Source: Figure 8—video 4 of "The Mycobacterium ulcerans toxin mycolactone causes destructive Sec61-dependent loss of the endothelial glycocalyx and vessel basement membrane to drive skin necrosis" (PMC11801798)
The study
The authors expose cultured primary human endothelial cells to mycolactone, an inhibitor of the Sec61 translocon and the toxin of Buruli ulcer, and test its effects on cell shape, adhesion, migration and permeability. They also test whether supplying laminins, proteins of the vessel basement membrane, as a coating changes the response.

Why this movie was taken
It is one of a set of scratch assays comparing solvent (DMSO) or mycolactone on uncoated wells with mycolactone on wells coated with different laminins. Here human umbilical vein endothelial cells (HUVECs) were seeded on laminin-411 (5 µg/ml coating); the next day the monolayer was scratched with a pipette tip and 10 ng/ml mycolactone was added. Single panel, grey-scale, no fluorescent marker, zenCELL Owl incubator microscope. One image every 15 min; the red printed clock runs from 00min to 23h:15min. A ruler in µm lies along the bottom left. The cell-free band in the first frame is the scratch.

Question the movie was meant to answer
How do HUVECs on laminin-411 behave around a scratch over about 23 h in mycolactone?

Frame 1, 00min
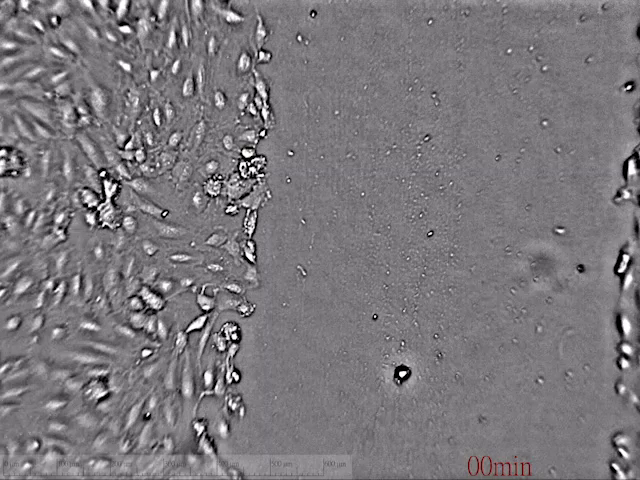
The system is a sheet of human umbilical vein endothelial cells, the lining of a vessel wall, gripping a laminin-411 coat. In other work, endothelial cells bind this basement-membrane laminin mainly through integrins such as α6β1, and a scratch frees edge cells from contact, so they extend lamellipodia, pull on new adhesions and draw followers along through VE-cadherin junctions. Mycolactone blocks Sec61, through which most secreted and many membrane proteins enter the ER. Existing integrins, junction proteins and matrix are not destroyed at once but can no longer be properly replaced, so any deficit should appear over hours as they turn over. Supplying laminin from outside tests whether lost matrix is a limiting part of that deficit.

At time zero the toxin has had no time to act. Behind the edge the cells form a nearly continuous sheet of spread, polygonal to spindle-shaped cells, so attachment on laminin-411 looks sound. The wound is about 650 µm wide and contains no spread cells, only small particles, probably debris. Rounded, bright cells and clumps along both margins are probably cells damaged or peeled back by the tip, and no broad lamellipodia reach into the gap yet. Whether the laminin coat survived the scrape cannot be seen.

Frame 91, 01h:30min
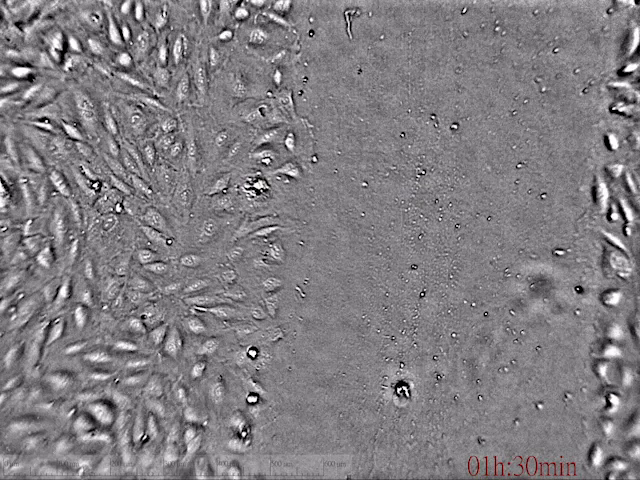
The wounded endothelium is recovering and has begun to migrate. Over the first 30 to 45 min most of the bright, contracted clumps at and behind the edge flatten or disappear, so many of the cells I called damaged were probably only retracted and are respreading, although some may have floated off. Edge cells then push thin, flat sheets into the gap, and several elongate toward it. Both margins advance, narrowing the wound from about 650 to roughly 570–590 µm; part of this early gain is spreading rather than true locomotion.

Cells behind the front remain packed and spread, without evident gaps, so the sheet moves as a unit, probably through actin-driven protrusion and the integrins and VE-cadherin already at the surface. Such a vigorous start is expected before Sec61 block has depleted those proteins, so it does not yet show laminin-411 protecting the cells. The scraped surface clearly still supports attachment, which fits some coat surviving but does not prove it.

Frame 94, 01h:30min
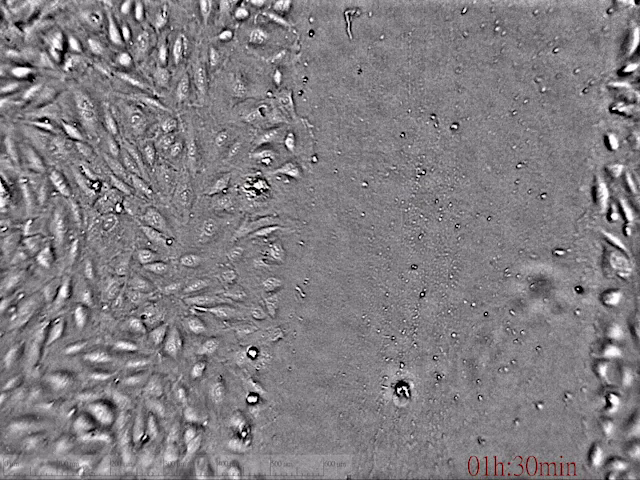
The endothelium shows no change here because no biological time has passed: the clock still reads 01h:30min, and every edge cell, and even the loose debris in the wound, sits exactly where it was. This is the same moment shown again, so it says nothing about whether the cells have paused, and it should not be read as mycolactone stalling migration. Living edge cells would be expected to show at least some ruffling or displacement over a real 15 min step.

The state of the system therefore stands as described. The sheet on laminin-411 is spread and packed, its margins have begun to enter a gap still about 570–590 µm wide, and there is no visible sign yet of toxin-driven rounding or detachment. Whether this early advance persists as Sec61-dependent proteins run down remains open.

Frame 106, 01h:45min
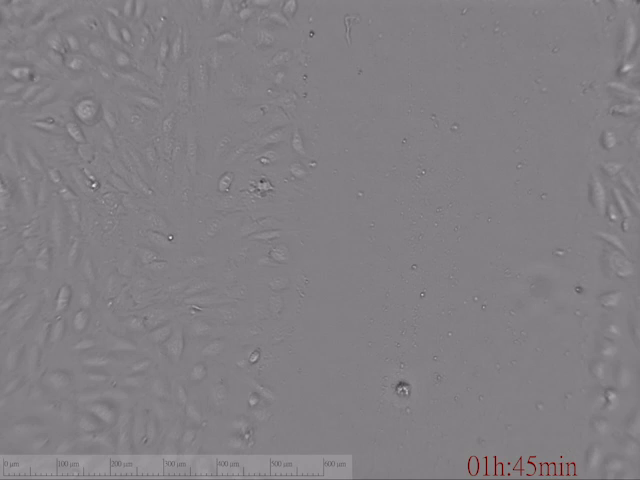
The endothelium holds together and keeps its grip over this 15 min. The cells look faint only because image contrast has dropped across the whole field, debris included, so this is not sudden flattening or loss. The same spindle-shaped and polygonal cells can be followed behind the margin, with small shifts and slight changes of outline, and no gaps clearly open between them. The edges gain little beyond measurement error, leaving the wound at roughly 560–580 µm, so the fast early respreading has probably given way to slower crawling.

One cell well inside the sheet, spread at 01h:30min, has now drawn up into a large round body. A smaller one nearer the wound has rounded in the same 15 min and carries two bars across its middle, which fits chromosomes already separating. Neighbours of both stay spread, so this is probably mitotic rounding rather than a general toxin effect, although early detachment of the larger cell is possible; division into two daughters would settle it. Adhesion still seems to rest on existing surface proteins, so protection by laminin-411 remains untested.

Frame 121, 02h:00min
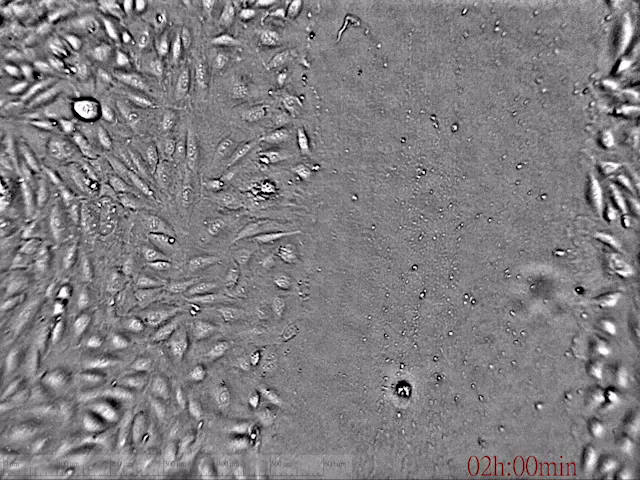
The endothelium is still completing cell division two hours into mycolactone. Deep in the sheet, an oval cell that had a thin transverse line at 01h:45min, probably its chromosomes lined up at metaphase, is now two compact, bright bodies lying end to end, with a narrow dark cleft between them across the cell's long axis. This is most likely anaphase followed by cytokinesis, with an actomyosin ring pinching the cell in two. Nearer the wound, the small rounded cell with two bars has already become two separate bodies that are starting to flatten, a second probable division finished within about 15 min. Such divisions rely largely on cytoskeleton and proteins made before the toxin was added, so they show intact machinery rather than escape from Sec61 block.

The large rounded cell remains a single bright body, slightly more angular. Mitosis is still the likelier reading, but it is unproven.

Neighbours of these cells stay spread and packed, so the sheet keeps its cohesion while individual cells loosen their grip to divide. With contrast restored, edge cells still reach toward the gap, but the margins gain little beyond measurement error, consistent with slow crawling.

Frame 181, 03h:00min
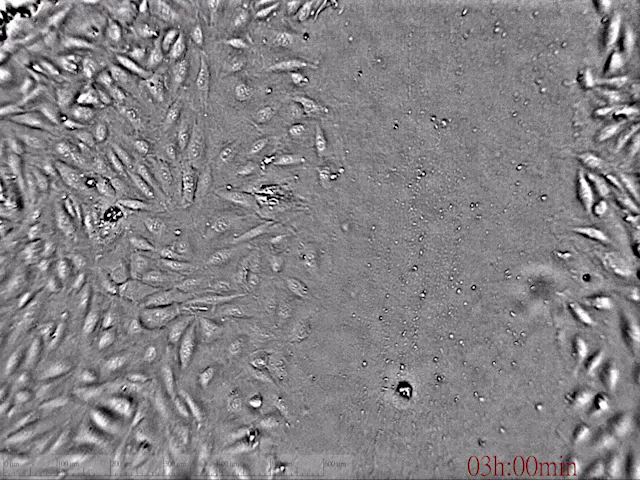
The endothelium is still crawling into the wound and dividing three hours into mycolactone. Individual leading cells on both margins move roughly 20–40 µm inward while debris in the gap stays put, narrowing the wound to about 500–530 µm. This is real locomotion, probably driven by actin protrusion and integrin adhesions that Sec61 block has not yet depleted.

The large rounded cell inside the sheet resolves into two bodies by 02h:30min and then flattens, which strongly favours mitosis over detachment. The pair seen separating at 02h:00min loses its rounded shape within about 15 min. Nearer the wound, another cell draws up at 02h:15min, appears two-lobed by 02h:30min and flattens by 02h:45min, probably a further division. Respreading shows that the daughters can still re-form adhesions on this surface.

A dark granular clump appears beside a vesicle-rich cell at 02h:45min and persists; it could be a dying cell or settled debris. The surrounding sheet opens no clear gaps, so widespread toxin damage is not evident.

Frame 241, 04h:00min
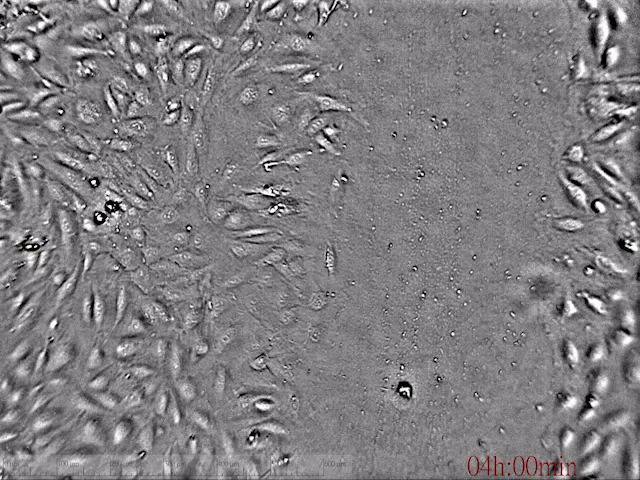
The endothelium is still migrating and dividing four hours into mycolactone. A leading cell on the far margin sends a thin protrusion into the gap and its body follows by roughly 40 µm, while most neighbours gain nearer 20 µm. The wound is now about 430–490 µm wide. On the opposite margin, a few spindle cells sit slightly ahead of their followers, so the front may be loosening.

Several cells round up and become paired bodies, both deep in the sheet and at the two edges. Two were single rounded bodies at 03h:30min, double at 03h:45min and largely flattened by 04h:00min. Such fast respreading argues for mitosis with working adhesion. These cells probably had most of the proteins for division before the toxin took hold, so this does not show protection by laminin-411.

The dark granular clump breaks into compact round bodies, which fits a dying cell fragmenting, though moving debris remains possible. The surrounding cells stay spread.

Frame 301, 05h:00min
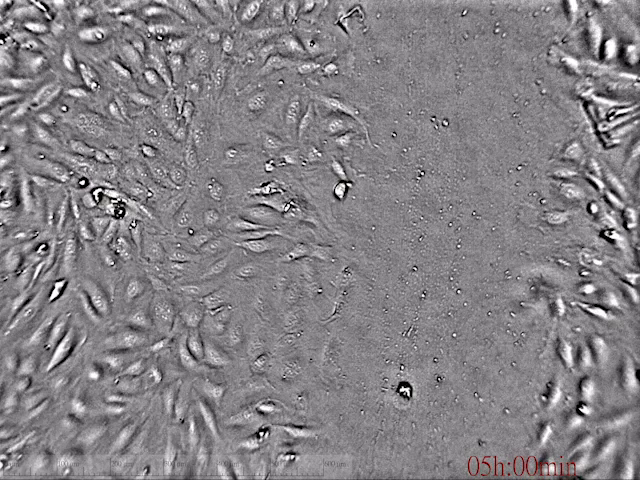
The endothelium keeps advancing and dividing five hours into mycolactone, and its front still makes adhesive, flat protrusions. The spindle cells that stood ahead of their followers flatten into thin, curved cells, and the space behind them is largely filled with thin, spread cells, which weakens my earlier suggestion that this margin was loosening. Both edges move inward, leaving a wound of roughly 370–430 µm. Such spreading probably draws on integrins still at the surface.

Deep in the sheet, one rounded cell at 04h:15min becomes a pair by 04h:30min and has flattened by 05h:00min; another pair at 04h:30min flattens within 15 min. These fit division followed by re-adhesion.

A leading cell has just drawn up into a bright body, either entering mitosis or losing grip. On the opposite margin, stiff, sharply angled refractile outlines appear among elongated cells, probably contracted cells or a fold, though debris is possible. Suspected cell death remains local, with no general rounding.

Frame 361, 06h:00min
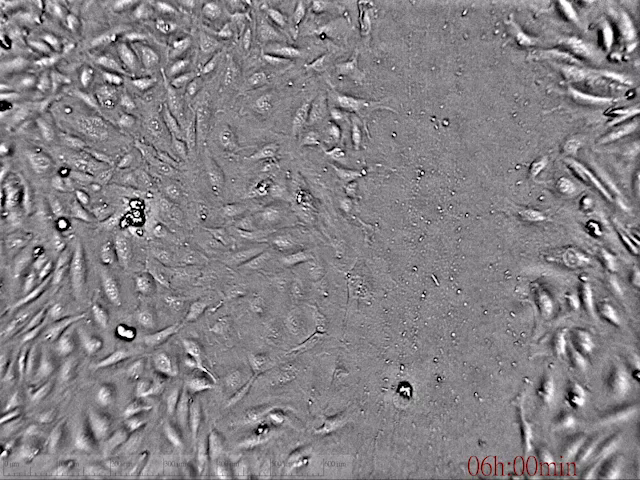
The endothelium keeps closing the wound six hours into mycolactone, with both fronts moving inward while debris in the gap stays put; the gap is now roughly 290–340 µm wide. Leading cells send out fine, branched processes, and one spreads very thin, so adhesion and actin protrusion still work at the edge.

The leading cell that had drawn up at 05h:00min becomes two curved bodies by 05h:30min and then flattens, favouring mitosis over loss of grip. Deep in the sheet, a spindle cell rounds by 05h:15min, is double at 05h:30min and has respread by 05h:45min; another is now pinching in two. The sharply angled outlines on the opposite margin relax into elongated, spread cells, so these were probably contracted cells or a fold, not debris.

The dark bodies left by the clump sit at two sites until 05h:45min; at 06h:00min both sites are empty and a single cluster of refractile round bodies lies roughly 40–90 µm away. Attached cells here do not crawl that far in 15 min, so these are probably loose, dead or detached cells that have drifted and clumped on top of the sheet. Some thinly covered areas behind the front hold slender, tailed cells, probably stretched by migration; an early toxin effect is possible but unproven.

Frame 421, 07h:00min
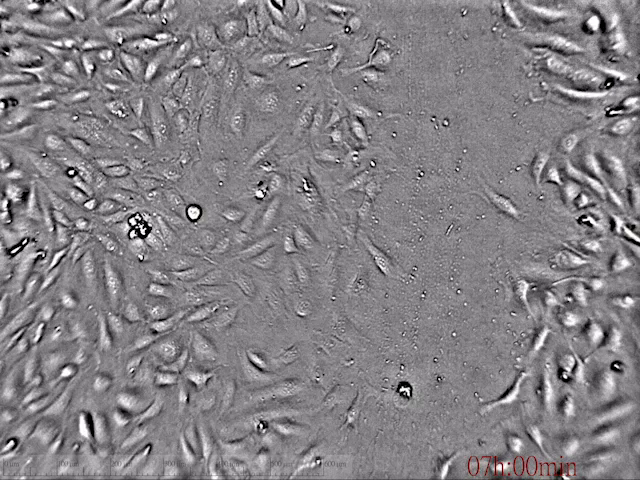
Seven hours into mycolactone, the endothelium is still closing the wound, now roughly 190 µm wide opposite leaders and up to about 300 µm elsewhere, but some leaders are moving more independently. On the far margin, a leading cell stretches into a polarised spindle with a fine forward process and travels about 60 µm, leaving open surface behind it. Further along that edge, neighbours become angular and slender, with long processes reaching into the gap and between cells. Actin protrusion and adhesion therefore still work. The looser front could reflect ordinary leader-cell escape or early loss of junction proteins that Sec61 block prevents cells from replacing; shape alone cannot decide.

The deep cell that was pinching at 06h:00min soon flattens, supporting completed division. At the far margin, a cell contracts by 06h:15min, becomes paired by 06h:45min and largely flattens by 07h:00min, probably another mitosis. A newly rounded cell near the persistent refractile cluster is unresolved: it may be dividing or dying. Most of the sheet remains spread, without general detachment.

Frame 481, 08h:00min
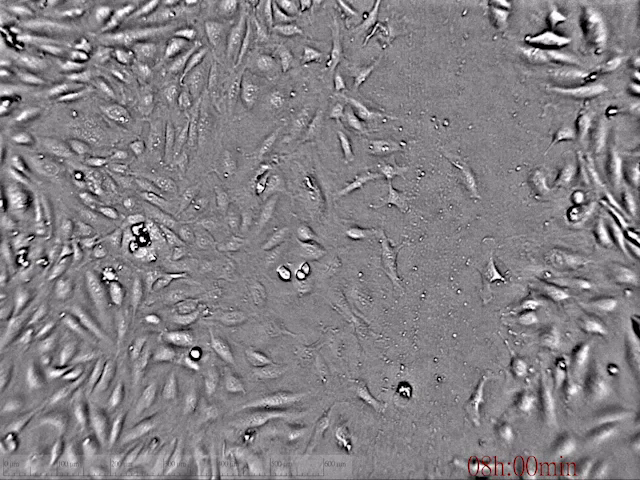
Eight hours into mycolactone, the endothelium is still migrating and dividing, but closure is becoming uneven as leaders go ahead of the sheet. The isolated far-margin leader crosses roughly 60 µm, and a second cell there withdraws from its neighbours into a tapered body with long processes. Facing leaders are now about 90–160 µm apart, while stretches without leaders remain roughly 250–300 µm wide. On the opposite front, slender and star-shaped cells stand among apparently open spaces, although very thin lamellae may be invisible. Traction clearly still works. Weaker cell–cell cohesion, perhaps from VE-cadherin not being replaced, is plausible, but ordinary leader escape looks the same.

The rounded cell near the refractile cluster becomes paired by 07h:15min and flattens by 07h:45min, favouring mitosis over death. Deeper in, another cell contracts, is two-lobed by 07h:45min, and by 08h:00min leaves one smooth body beside a granular one, perhaps a blebbing daughter. Behind the front, a rounded cell now appears cleft, beside a rounded neighbour. General detachment is absent.

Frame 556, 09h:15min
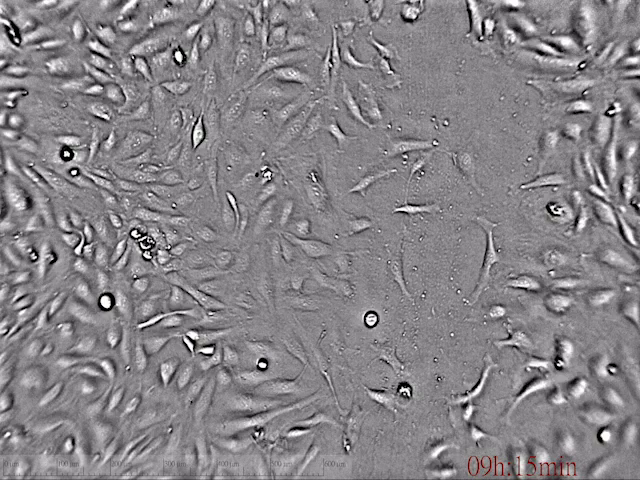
Nine hours into mycolactone, the endothelium is still migrating, but advance across the wound is now patchy. The isolated far-margin leader flattens and gains little ground, while cells from the opposite front elongate toward it; by 09h:00min one process nearly or actually reaches it. This looks like the first bridge, and contact may be slowing the leader. The other far-margin leader stretches to roughly 150 µm, mostly along the wound rather than across it, and slender neighbours nearby also lengthen. Elsewhere the gap is still roughly 100–290 µm. Weakened cohesion from unreplaced junction proteins could produce such shapes, as could ordinary scattering at a sparse front.

The rounded neighbours behind the front flatten by 08h:15min, supporting division. Several other cells round, pair and respread, but one pair formed by 08h:15min remains contracted and angular at 09h:15min, possibly re-adhering more slowly. A newly rounded leader is probably entering mitosis. Deep in the sheet, a lumpy, bleb-like body appears fully formed at 08h:15min where no such body lay 15 min earlier, then becomes compact and persists; it could be a cell dying in place or a detached one that has settled there. Most cells stay attached.

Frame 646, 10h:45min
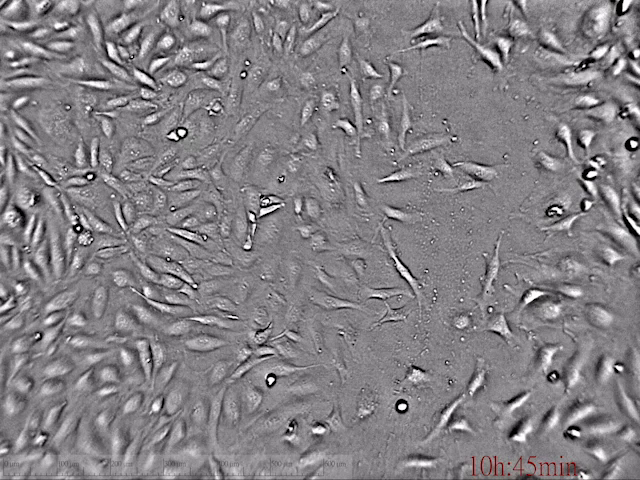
Nearly eleven hours into mycolactone, the endothelium can still divide and re-adhere, but migration is producing little coordinated closure. The rounded leader splits by 09h:30min and its daughters soon flatten, confirming mitosis; several cells behind it divide similarly, and another is now a rounded pair. The first far-margin leader now lies among elongated cells from the opposite front, but its own margin has not filled in behind it. The other leader stretches along the wound to about 230 µm by 10h:00min, its tip reaching the first leader, then shortens to roughly 140 µm without clearly crossing. Facing leaders remain around 100–150 µm apart, and the widest stretch is still about 250–300 µm.

Probably traction persists while cohesion or directional guidance is weak; Sec61 block could contribute, but sparse leaders also wander. A new angular, refractile group behind the front looks contracted, as earlier ones that relaxed did. At 10h:45min the old refractile cluster, the compact body near it and a debris particle in the wound all vanish together, just as the whole field jumps by about 20 µm. The well was probably knocked, so this shows which bodies were only loosely held, not a wave of toxin-driven detachment; the spread cells and the freshly rounded mitotic ones keep their places.

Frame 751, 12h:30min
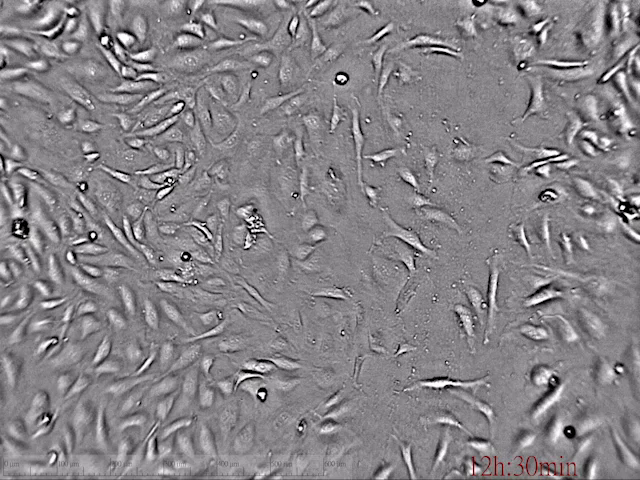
Twelve and a half hours into mycolactone, the endothelium still divides and crawls, but closure depends on individual cells rather than a continuous front. A leader rounds up by 11h:15min and stays one rounded body for about an hour, drifting roughly 40 µm toward the opposite margin; by 12h:30min flattened cells lie at its place, against or very near that margin, making a second probable bridge. No two-bodied stage is caught, so this may be a slow mitosis or a cell that lost and regained its grip. Another rounded cell near the wound splits at 11h:00min and its daughters re-spread, so adhesion remains usable. A third cell now stretches about 170 µm across the wound. Elsewhere the gap is still about 90–250 µm, and the long far-margin leader stays stretched along it. On that margin, a cell trails a thread roughly 100 µm long to its neighbours, then spreads alone by 12h:30min; weak cohesion or slow tail release could explain this.

The angular group behind the front does not relax: it draws into a bleb-like cluster from 11h:45min. A similar cluster appears inside the opposite sheet at the same time. Blebs suggest dying cells, but strongly contracted living ones can look alike; dermal endothelial cells at a similar dose lost no significant viability by 24–48 h, although about 20% had detached alive by 24 h (PMC4504485). Most cells stay attached.

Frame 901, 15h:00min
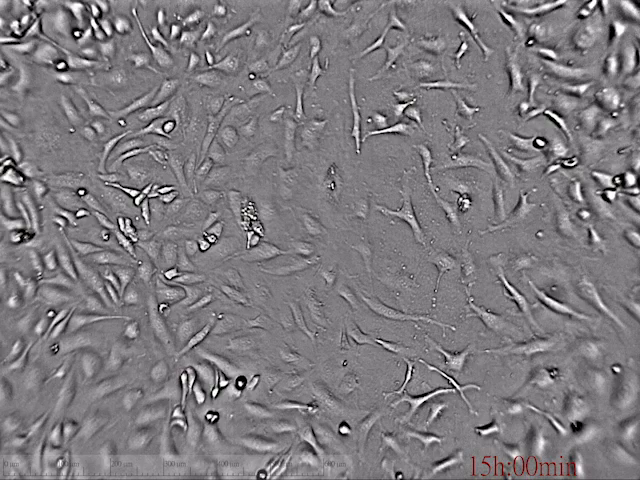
Fifteen hours into mycolactone, the endothelium is occupying the wound as scattered cells rather than restoring a sheet. Spindle and star-shaped cells from both fronts now mingle in the former gap, including its widest stretch, which was some 250 µm across at 12h:30min, but uncovered-looking spaces remain between most of them. The long leader lengthens to about 200 µm along the wound at 13h:30min and by 13h:45min has given way to shorter, branched cells. The cell lying across the wound reaches about 225 µm at 13h:15min, then shortens from 13h:45min and becomes branched by 14h:30min. Both were stretched by strong traction and later let go at an end, so adhesions can still be released. Continuous junctions are not evidently rebuilt; that fits depletion of Sec61-dependent junction proteins such as VE-cadherin, though low density could do the same.

Behind the opposite front, groups of cells become narrow, angular and refractile. One group, drawn up by 13h:45min, is still contracted at 15h:00min, too long for the mitoses seen earlier, so retraction is likelier, with or without weakening adhesion. The bleb-like clusters persist, and a granular body newly present in the wound may be another dying cell or a loose one that has settled. Most cells remain attached, so laminin-411 is not visibly preventing loosening, but only comparison wells can show whether it reduces it.

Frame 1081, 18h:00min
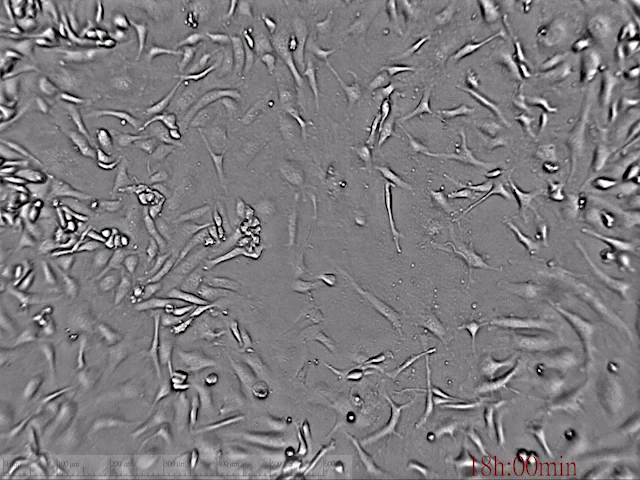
Between fifteen and eighteen hours in mycolactone, the endothelium loses sheet organisation on both sides while its cells keep crawling. Behind the front that carries the bleb-like clusters, cells draw into bundles and leave bare-looking surface between them, although very thin lamellae could hide there. One star-shaped group turns compact and refractile by 16h:00min and is beaded by 18h:00min, either strongly contracted or dying. Nearby, another row contracts by about 16h:30min and stays bright. The group contracted at 15h:00min partly lengthens into spindles instead, and the oldest bleb-like cluster keeps changing shape, so contraction in these cells is active and at least partly reversible.

In the former wound, cells keep changing partners without filling the gaps. One stretches to roughly 200 µm by 17h:00min with a rippled edge, then shortens to about 130 µm. Actomyosin traction and some adhesions therefore persist, while junctions and probably matrix anchorage are failing, as expected if Sec61 clients are not replaced. In dermal endothelial cells, mycolactone roughly halved VE-cadherin and PECAM-1 by 24 h (PMC4504485). Most cells remain attached, but no division can be followed confidently, and laminin-411 is not visibly preserving the monolayer.

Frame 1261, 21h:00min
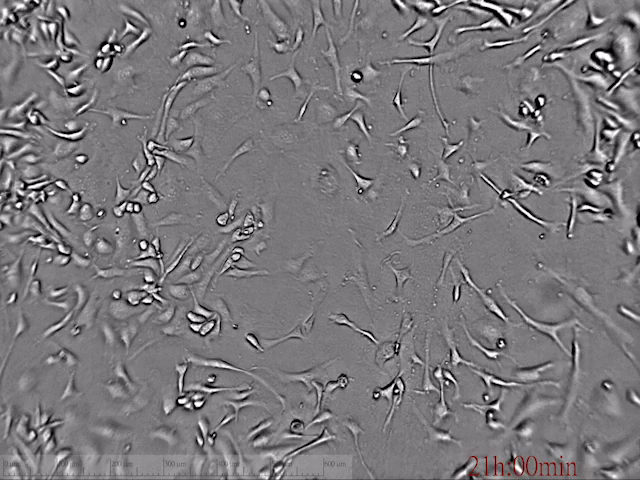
Between eighteen and twenty-one hours in mycolactone, the endothelium behaves as a loose network of contractile cells, no longer as a sheet with a front. Cells become slender and branched, and behind one former margin several line up end to end as a cord beside bare-looking surface. In the other former sheet, one cell shortens from roughly 135 to 85 µm by 20h:00min, grows forked feet, and by 21h:00min lies in a long spindle, though two overlapping cells could look the same. Actomyosin and some adhesions therefore still turn over within half an hour.

Small, bright rounded cells become more numerous among attached ones, and slender cells at one site give way to a rounded cluster in the final half hour. Anchorage is probably failing as integrins, junction proteins and cell-made matrix run down, leaving contraction poorly opposed; death or mitosis could explain some rounding. The beaded group persists but loosens, which favours contracted living cells over dead ones. Laminin-411 keeps most cells attached at best; it does not visibly maintain the monolayer.

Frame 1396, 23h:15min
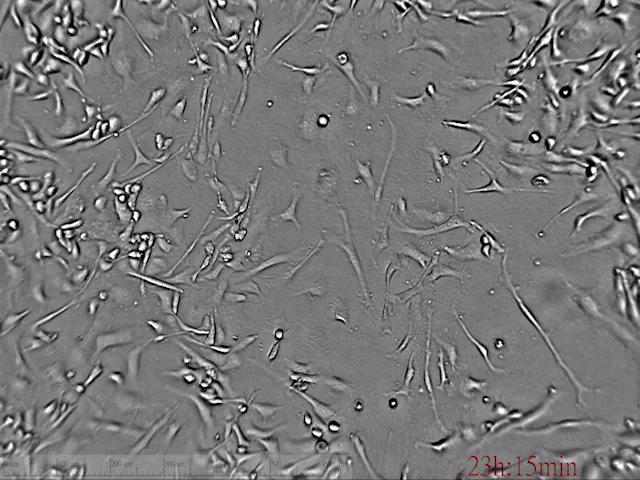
In the last two hours the endothelium stays a loose network of living, contractile cells, and the wound holds stretched individuals without a restored sheet. One branched cell beside the former margin becomes a single thread, roughly 220 µm long at 22h:30min and 300 µm at 23h:15min, unless two cells lie end to end. Its ends probably keep their grip while the body is pulled thin, as if the tail cannot release. Nearby, crossed spindles give way by 21h:45min to a star-shaped cell that then holds its long processes.

One rounded cluster shrinks and is replaced by slender cells within 45 min, so rounding may be reversible there, though some cells could have floated off. On the opposite side, a chain of rounded cells gathers and persists, more like failing anchorage. Over 23 h, early migration and division gave way to lost cohesion, consistent with running down of Sec61-dependent proteins. Laminin-411 does not prevent this; only comparison wells can show whether it delays it.

